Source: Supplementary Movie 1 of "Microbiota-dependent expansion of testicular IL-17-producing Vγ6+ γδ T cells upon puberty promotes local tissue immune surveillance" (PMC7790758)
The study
The authors characterise γδ T cells in the testis of mice by flow cytometry and microscopy, at steady state and during bacterial infection, using reporter, knockout and germ-free animals.

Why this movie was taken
It is part of the basic description of γδ T cells in the uninfected testis. Testes were taken from adult TcrdH2BeGFP reporter mice, held still in a chamber flushed with oxygenated medium, and imaged ex vivo by two-photon microscopy (excitation 920 nm). γδ T cells express histone-bound eGFP, so green marks their nuclei. The blue signal is not explained for the movie; it is probably collagen, which the matching figure shows in white-grey. There is one panel, a 3D view inside a white wireframe box (Imaris). The printed clock runs from 0:00:00 to 0:35:17 (h:min:s) over 43 frames, so about 50 s per frame if evenly spaced. Scale bar 50 µm.

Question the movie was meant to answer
Where are the γδ T cells in the explanted testis, and what does each of them do over time?

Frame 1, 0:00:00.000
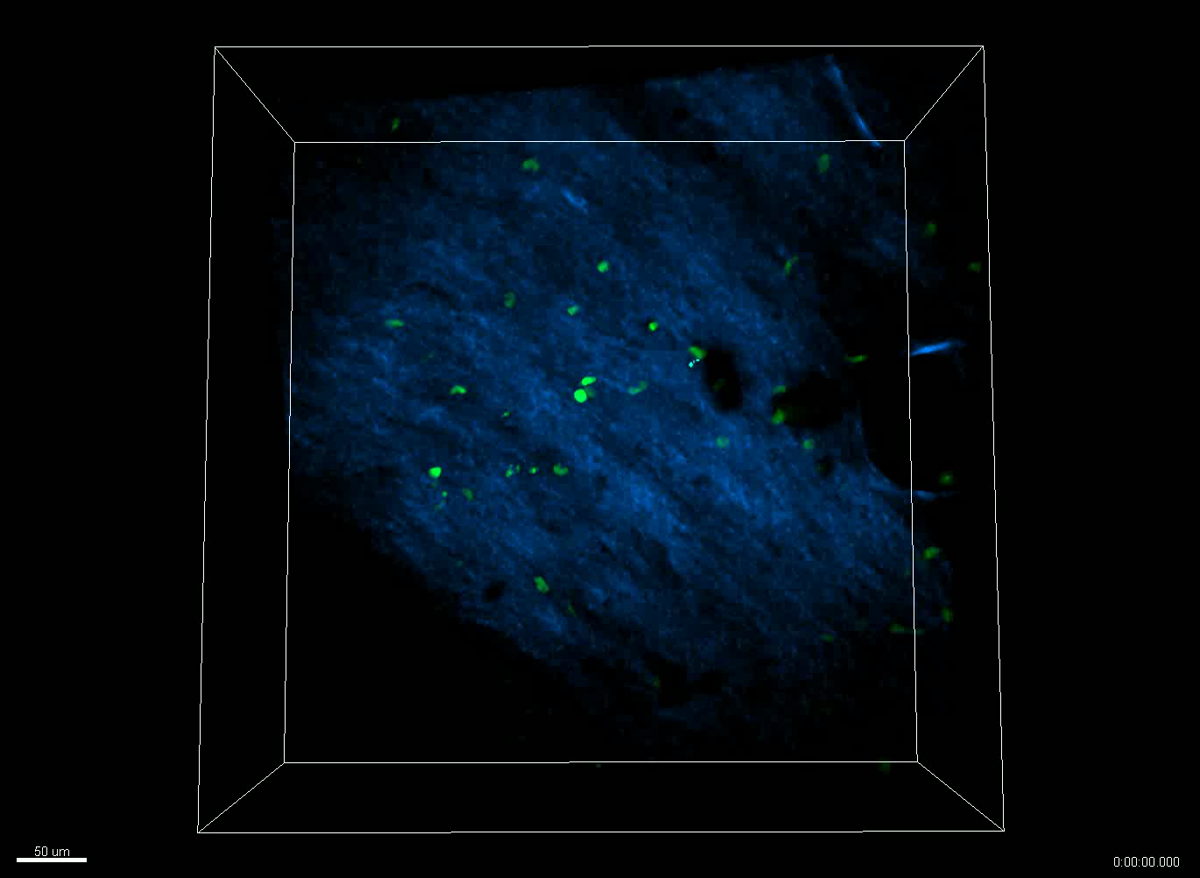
The mouse testis is enclosed by a collagen-rich capsule, the tunica albuginea. Beneath it, sperm develop in seminiferous tubules, separated by interstitium containing vessels, Leydig cells and immune cells. Sertoli-cell junctions and a suppressive local environment shield sperm antigens from immunity, yet the organ must still resist infection. γδ T cells suit this task because, in other barrier tissues, they settle long term and respond quickly, often with IL-17, without classical MHC-presented peptide. The experiment asks where they sit in uninfected tissue and whether they stay put or patrol.

A few dozen γδ T cells are scattered through a dense, obliquely grained fibrous sheet, probably collagen of the capsule, mostly singly, with a few close together. Several lie beside dark oval openings that may be vessels or gaps in the matrix; no vessel marker can decide. Histone-bound eGFP shows only nuclei, hiding cell bodies and protrusions. Some nuclei are round and compact, others elongated or bent, as expected if cells squeeze between fibres, although a nucleus can also be deformed in a stationary cell. Tiny clustered specks could be fragments of dying cells or autofluorescent debris. Movement cannot be judged from one time point, and explanted tissue lacks blood flow, so recruitment from circulation is not being tested.

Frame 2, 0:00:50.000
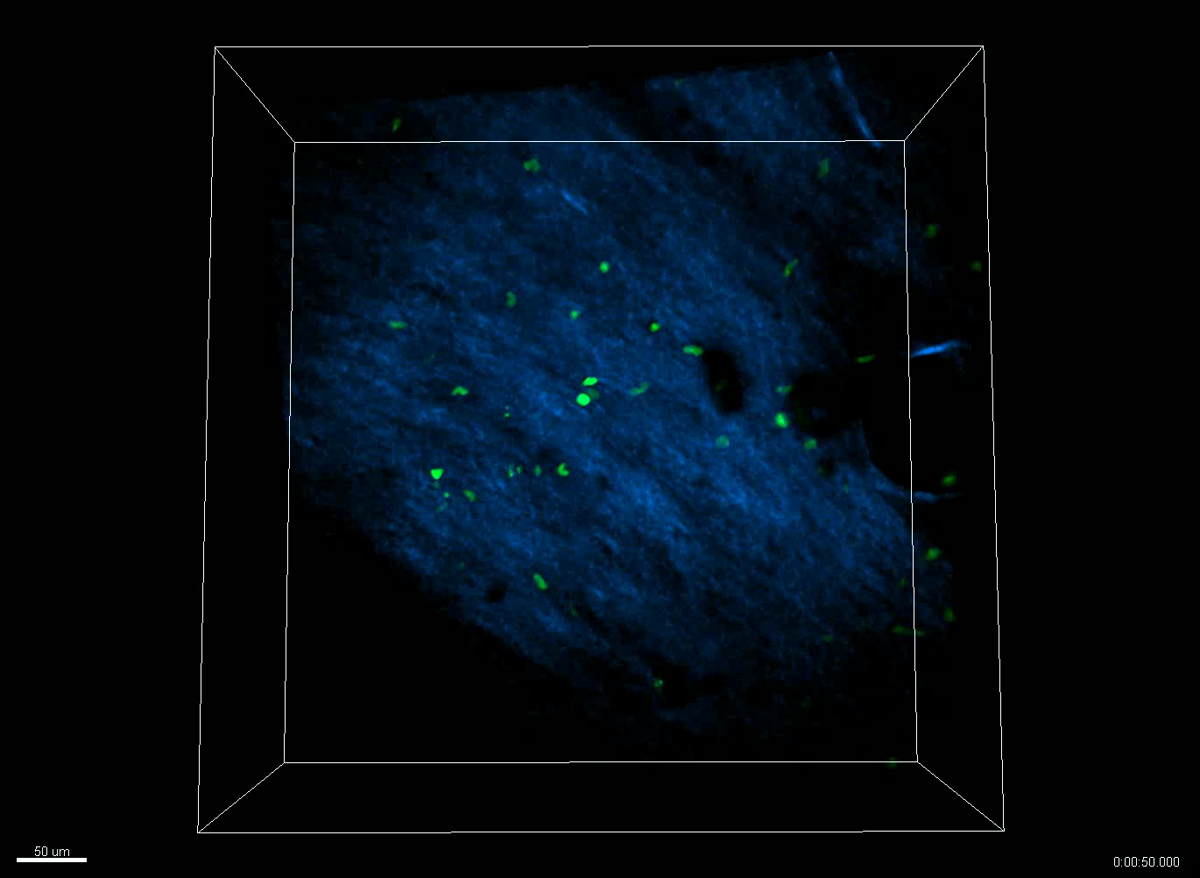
Most γδ T cells hold their positions over these 50 seconds while a few deform their nuclei in place, behaviour that fits resident cells probing their surroundings. Nearly all nuclei share a 1-2 µm shift in one direction; the fibres and the oval opening shift with them, so this is the whole sample moving and only differences from it count as cell behaviour. The cell at the edge of the oval opening changes from a compact, tilted nucleus to a longer one lying flatter, with its centre perhaps 4 µm further from the rim, and another, in the row of small specks, bends into a hook. In migrating leukocytes, actomyosin contraction and tight matrix gaps bend the nucleus this way, but rotation of an already bent nucleus would look similar.

A cell near the tissue edge, beyond the openings, moves about 4 µm more than the shared shift; one step cannot establish migration. The γδ T cell beside the larger opening looks rounder and brighter, more likely from a change in depth or orientation than from new histone-eGFP. The specks that vanished beside the oval opening had signal in both channels, so they were probably debris or a detection artefact rather than γδ T cells.

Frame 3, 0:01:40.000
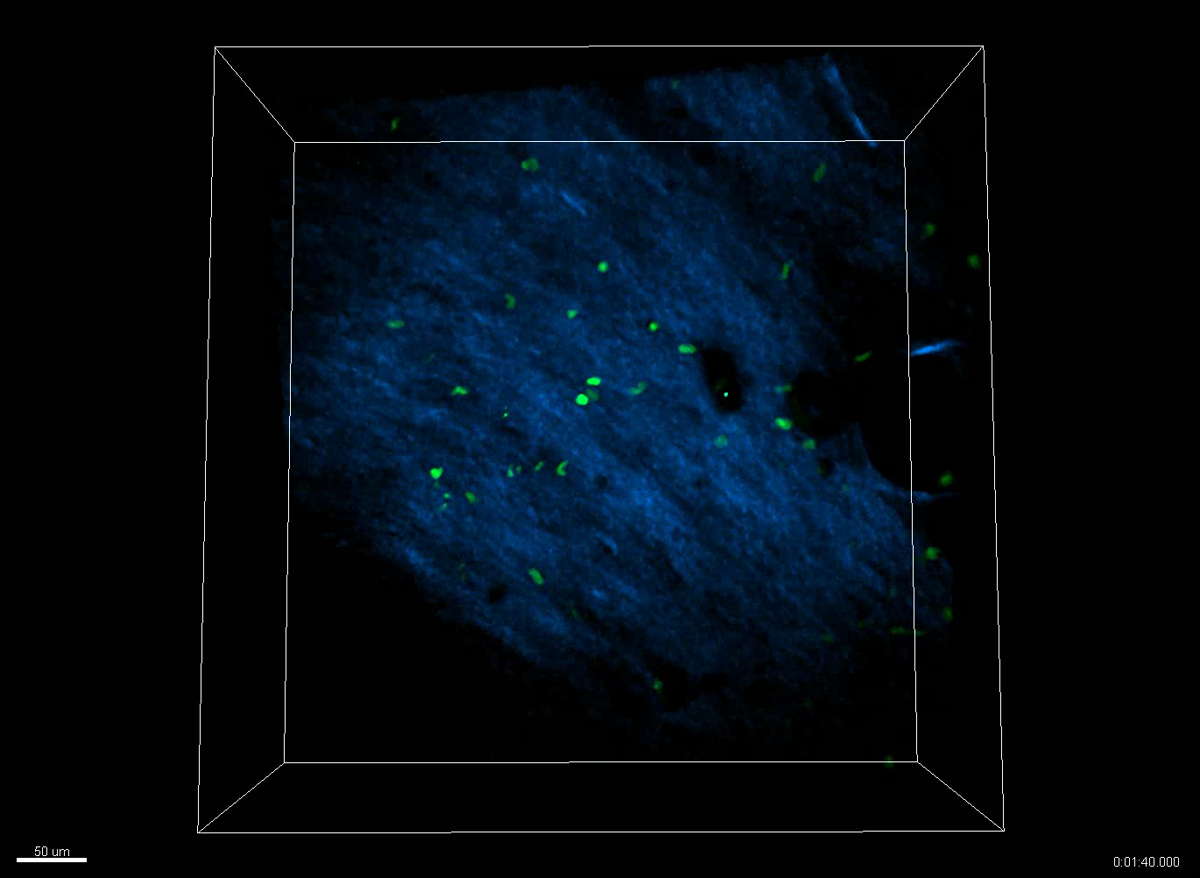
A minority of the γδ T cells now make small displacements of their own while most neighbours stay put, so the population is mixed rather than uniformly still. Beyond the slight shared drift, the cell at the oval opening slides about 3-4 µm away from its rim. In the close pair, the elongated nucleus moves a similar distance against the drift while its round, bright partner stays. A nucleus toward the lower tissue margin also shifts about 4 µm. These independent directions argue against explant settling and fit slow crawling through matrix, probably driven by actomyosin, though a nucleus can also shift inside a stationary cell.

Reshaping continues: the hooked nucleus opens into a thin crescent, its small neighbour becomes a tilted rod, and the nucleus beside the larger opening elongates. Squeezing between fibres or rotation could explain each.

The speck now inside the oval opening gives signal in both channels, so it is probably debris or autofluorescence, not an arriving γδ T cell.

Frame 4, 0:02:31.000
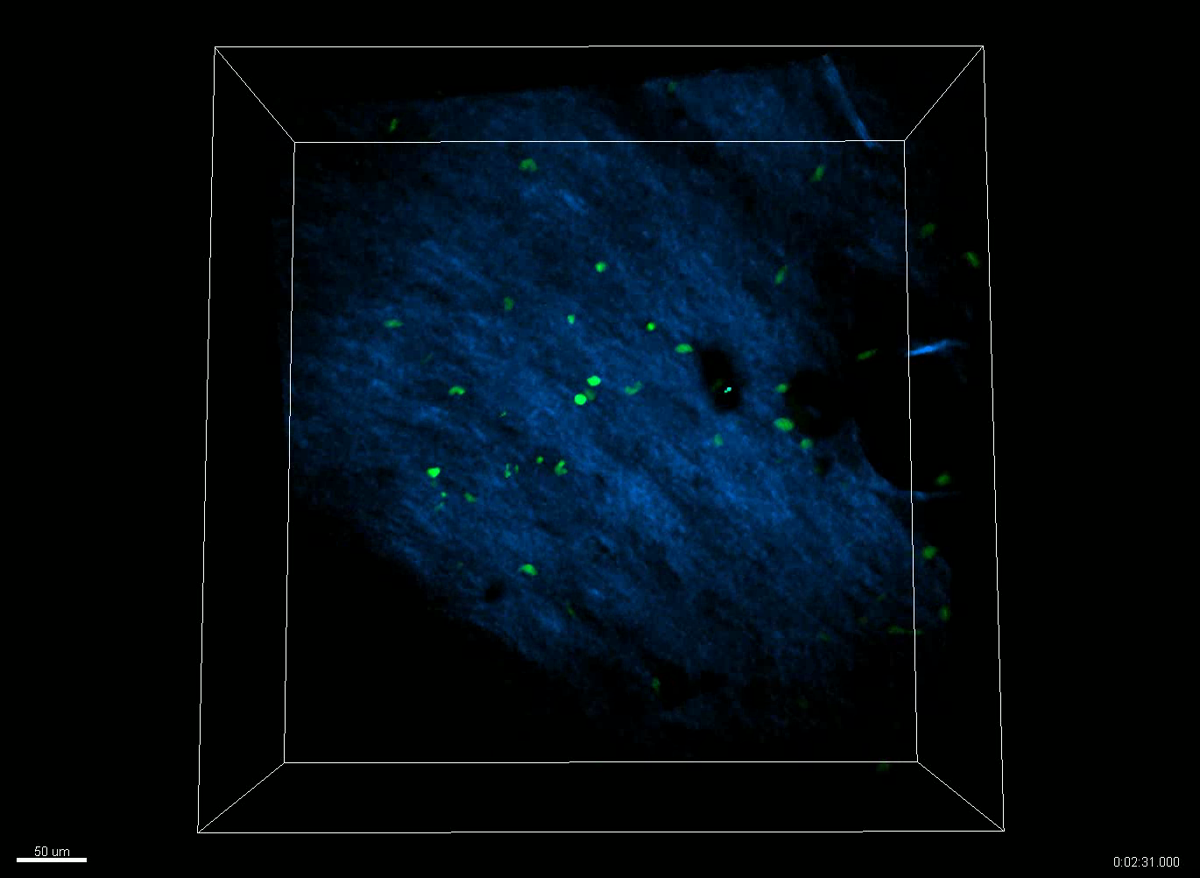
A few γδ T cells now appear to be crawling while most hold position, and the active ones do not all keep going. The clearest mover is the cell near the lower tissue margin, probably the one that stirred before. Beyond the shared drift, its nucleus travels about 6-7 µm in 51 s and swings from an oblique rod to a flatter, arched shape. That is within the range of T-cell crawling in other tissues, and the turning suggests it is steering between fibres.

Beyond the openings, the edge cell also shifts about 5 µm. The cell at the oval opening, by contrast, has nearly stopped, and the elongated nucleus of the close pair rounds up with little displacement. Together this hints at stop-and-go probing rather than steady patrol, though a few steps cannot establish it.

The small rod beside the crescent rounds into a dot and moves about 5 µm on its own; it could be a squeezed nucleus or a fragment carried by an unlabelled phagocyte.

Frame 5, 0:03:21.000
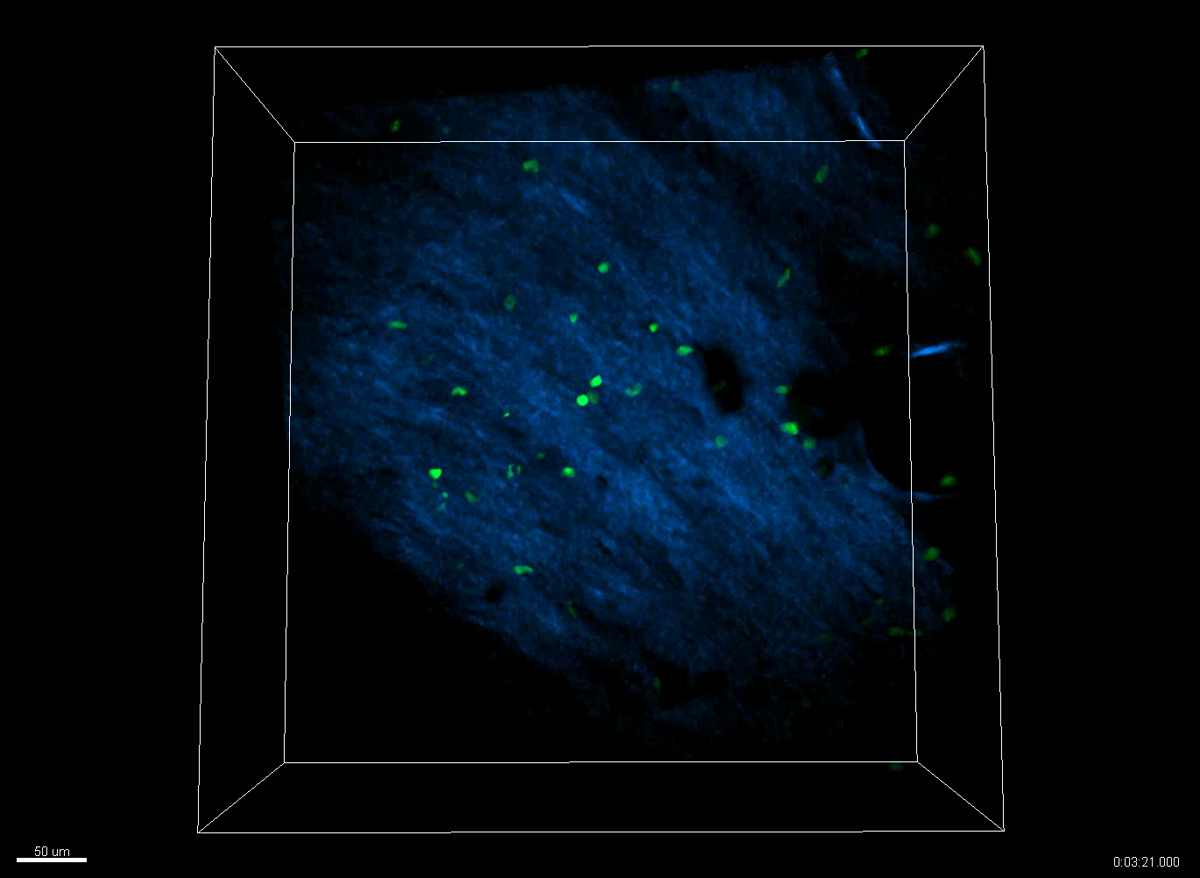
At least two γδ T cells now look like sustained crawlers, while most of the population still only follows the tissue drift. The edge cell beyond the openings makes its largest step, about 10 µm past the drift in 50 s and away from the openings. That is near the speed of T cells in lymph node, which average more than 10 µm/min [PMC4865483], so passive settling is unlikely. The cell near the lower margin moves about 7 µm past the drift, opposite to it, and its nucleus stretches into a bent rod, as if drawn through a narrow matrix gap.

Others switch state: the crescent nucleus compacts, brightens and shifts about 4 µm, so it was probably a deformed nucleus that rounded up, though a turn or change in depth would look similar. Beside the larger opening, one cell moves about 3-4 µm toward its neighbour; contact cannot be judged from nuclei. The dual-channel speck has vanished from the oval opening, supporting debris or artefact, while a faint nucleus there persists, probably deeper.

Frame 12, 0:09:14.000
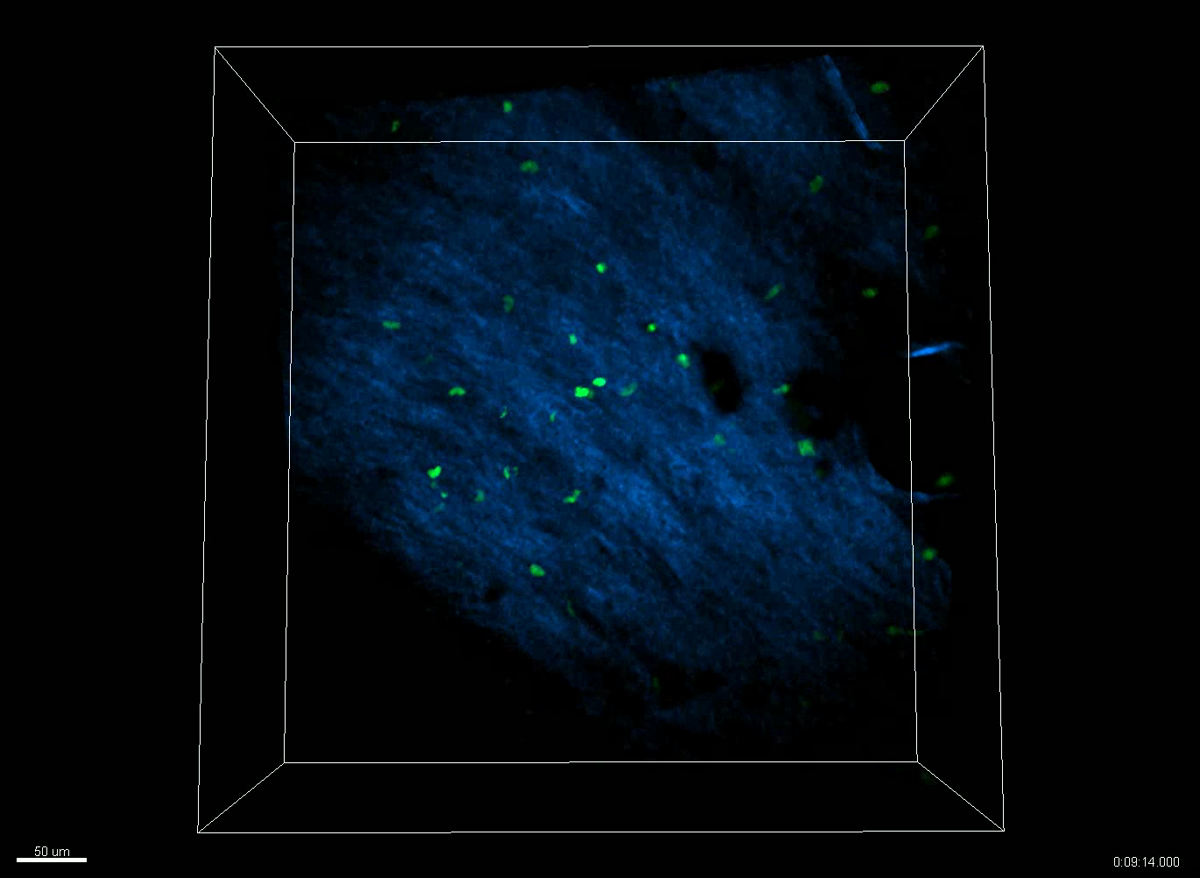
The γδ T cells now separate into a travelling minority and a majority that stays within about 5 µm of its place for six minutes. Beyond the openings, a cell, probably the earlier edge crawler, covers about 40-45 µm on a fairly direct path, roughly 7 µm/min, through a zone with almost no fibre signal. A nucleus near the upper margin appears at about 4 min and travels a similar distance, perhaps after rising from deeper tissue; it crosses the fibre grain. Neither route follows the fibres of the sheet, so fibre alignment alone probably does not steer these cells.

The small rod-turned-dot travels about 30 µm and elongates again, making a crawling cell likelier than a fragment, though phagocyte transport remains possible. Its former crescent neighbour turns and bends after about 19 µm, and a small nucleus above the bright close pair creeps about 15 µm toward it. The lower-margin cell reverses: it goes back about 12 µm toward where it came from, then rounds and stops, so it is an intermittent crawler that changes direction, not a sustained one.

Beside the larger opening, one nucleus moves about 18 µm until it and its neighbour appear as one, probably overlapping in depth; contact remains unproven.

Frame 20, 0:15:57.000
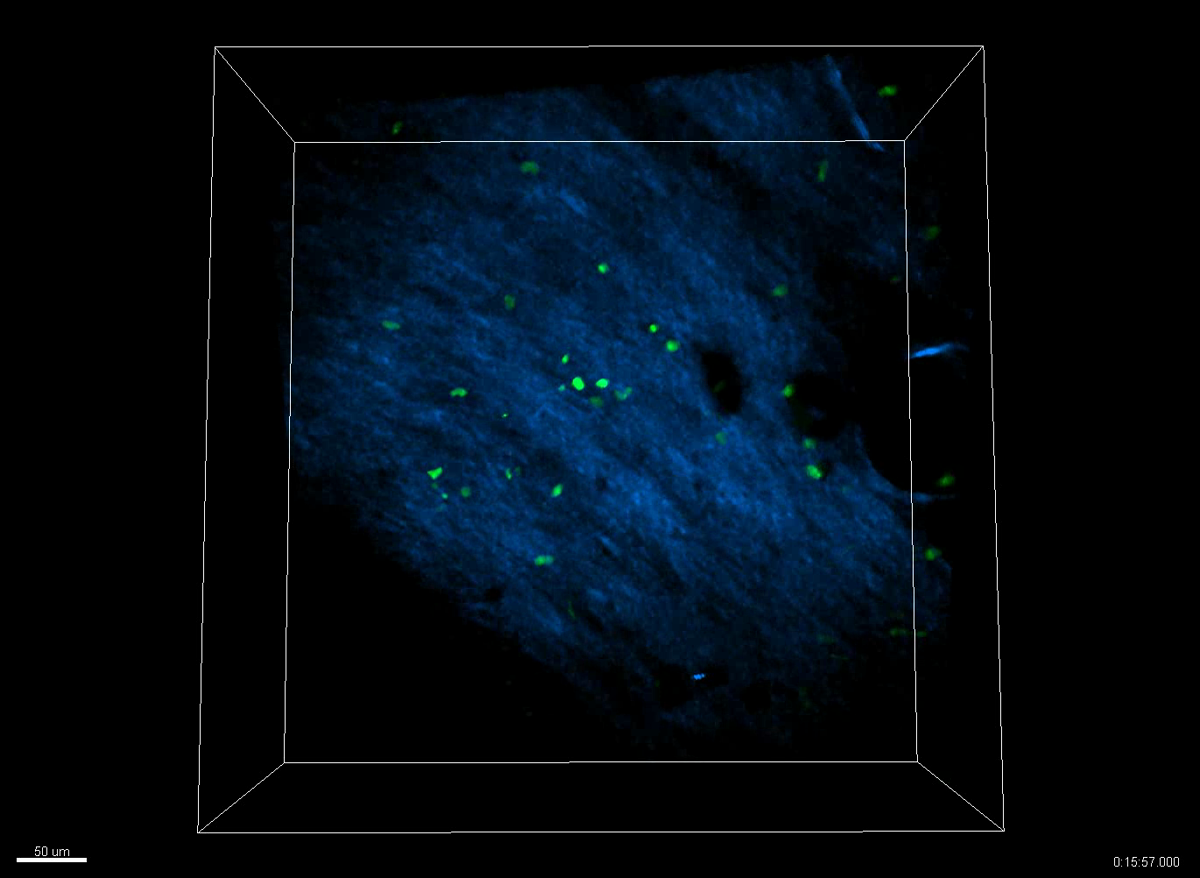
The γδ T cells keep their mixed behaviour, but the travellers now pause, turn back or leave. The probable edge crawler goes on for one more step, doubles back about 20 µm at nearly 6 µm/min until 13:26, then stalls and fades, so it alternates runs with turns and stops. Spontaneous pauses need no antigen: in other T cells they coincide with brief calcium signals [PMC5747518]. The upper-margin traveller reaches the tissue border and disappears, more likely by leaving the imaged volume than by dying.

Beside the larger opening, the nuclei that had appeared as one are two again, about 18 µm apart: one stays while the other goes to the small neighbouring gap. This fits a passing encounter and gives no evidence of lasting contact. The cell at the oval opening retreats about 13 µm from its rim within the first three minutes, then halts near a stationary neighbour. The former crescent cell is squeezed into a thin rod at 10:04, then turns and heads back. The lower-margin cell resumes after its pause, stretching into a two-lobed nucleus as it advances about 9 µm, perhaps through a matrix constriction.

The bright close pair is really a looser group. A dim nucleus wedged against it from the start becomes plainer as the brighter partner shifts about 7 µm, while the small rod-turned-dot arrives beside it by 10:55 and the small nucleus above creeps another 15 µm closer. No mitosis is visible, and most other cells hold position.

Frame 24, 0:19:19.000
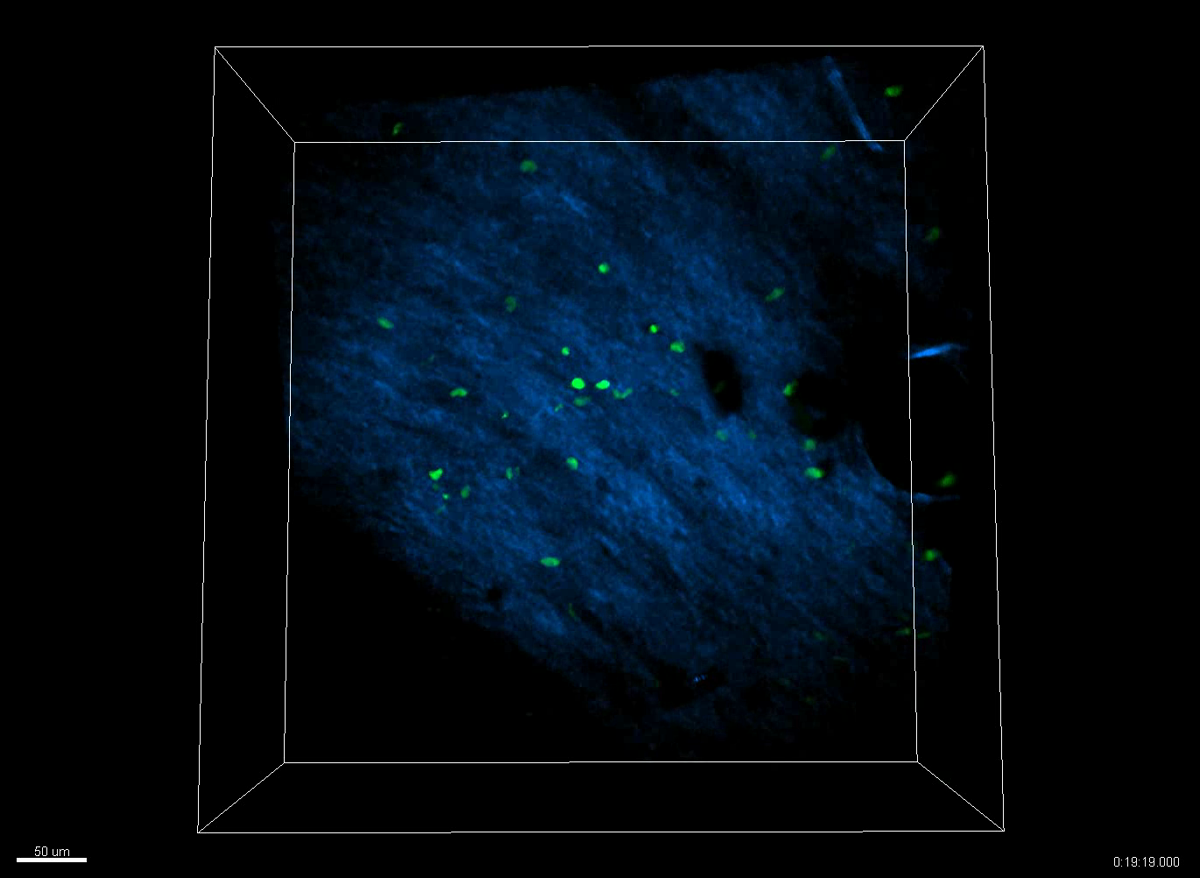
The explorers keep exchanging roles while most γδ T cells stay put, so motility looks episodic. The clearest mover is the cell above the lower-margin cell, the former crescent, which crawls about 22 µm across the fibre grain in just over three minutes. Its nucleus narrows, rounds up after its largest step (about 10 µm), then narrows and rounds again. This suggests repeated squeezing through matrix gaps, probably driven by actomyosin, though nuclear rotation could contribute. Near the upper tissue edge, a cell that had been nearly still for about 13 minutes sets off and travels about 15 µm, so stillness is a reversible state.

The lower-margin cell advances only about 5 µm as its two-lobed nucleus returns to one smooth oval, which favours transient deformation over division. The dim nucleus beneath the bright close pair slides about 11 µm sideways while both partners stay in place, so it is an independent crawler. The small nucleus that had joined the pair also leaves, moving about 14 µm partly back the way it came; its arrival and departure favour a crawling cell over a fragment.

Faint small nuclei appear below the oval opening and between it and the pair, probably rising in depth. The cells show no gathering there.

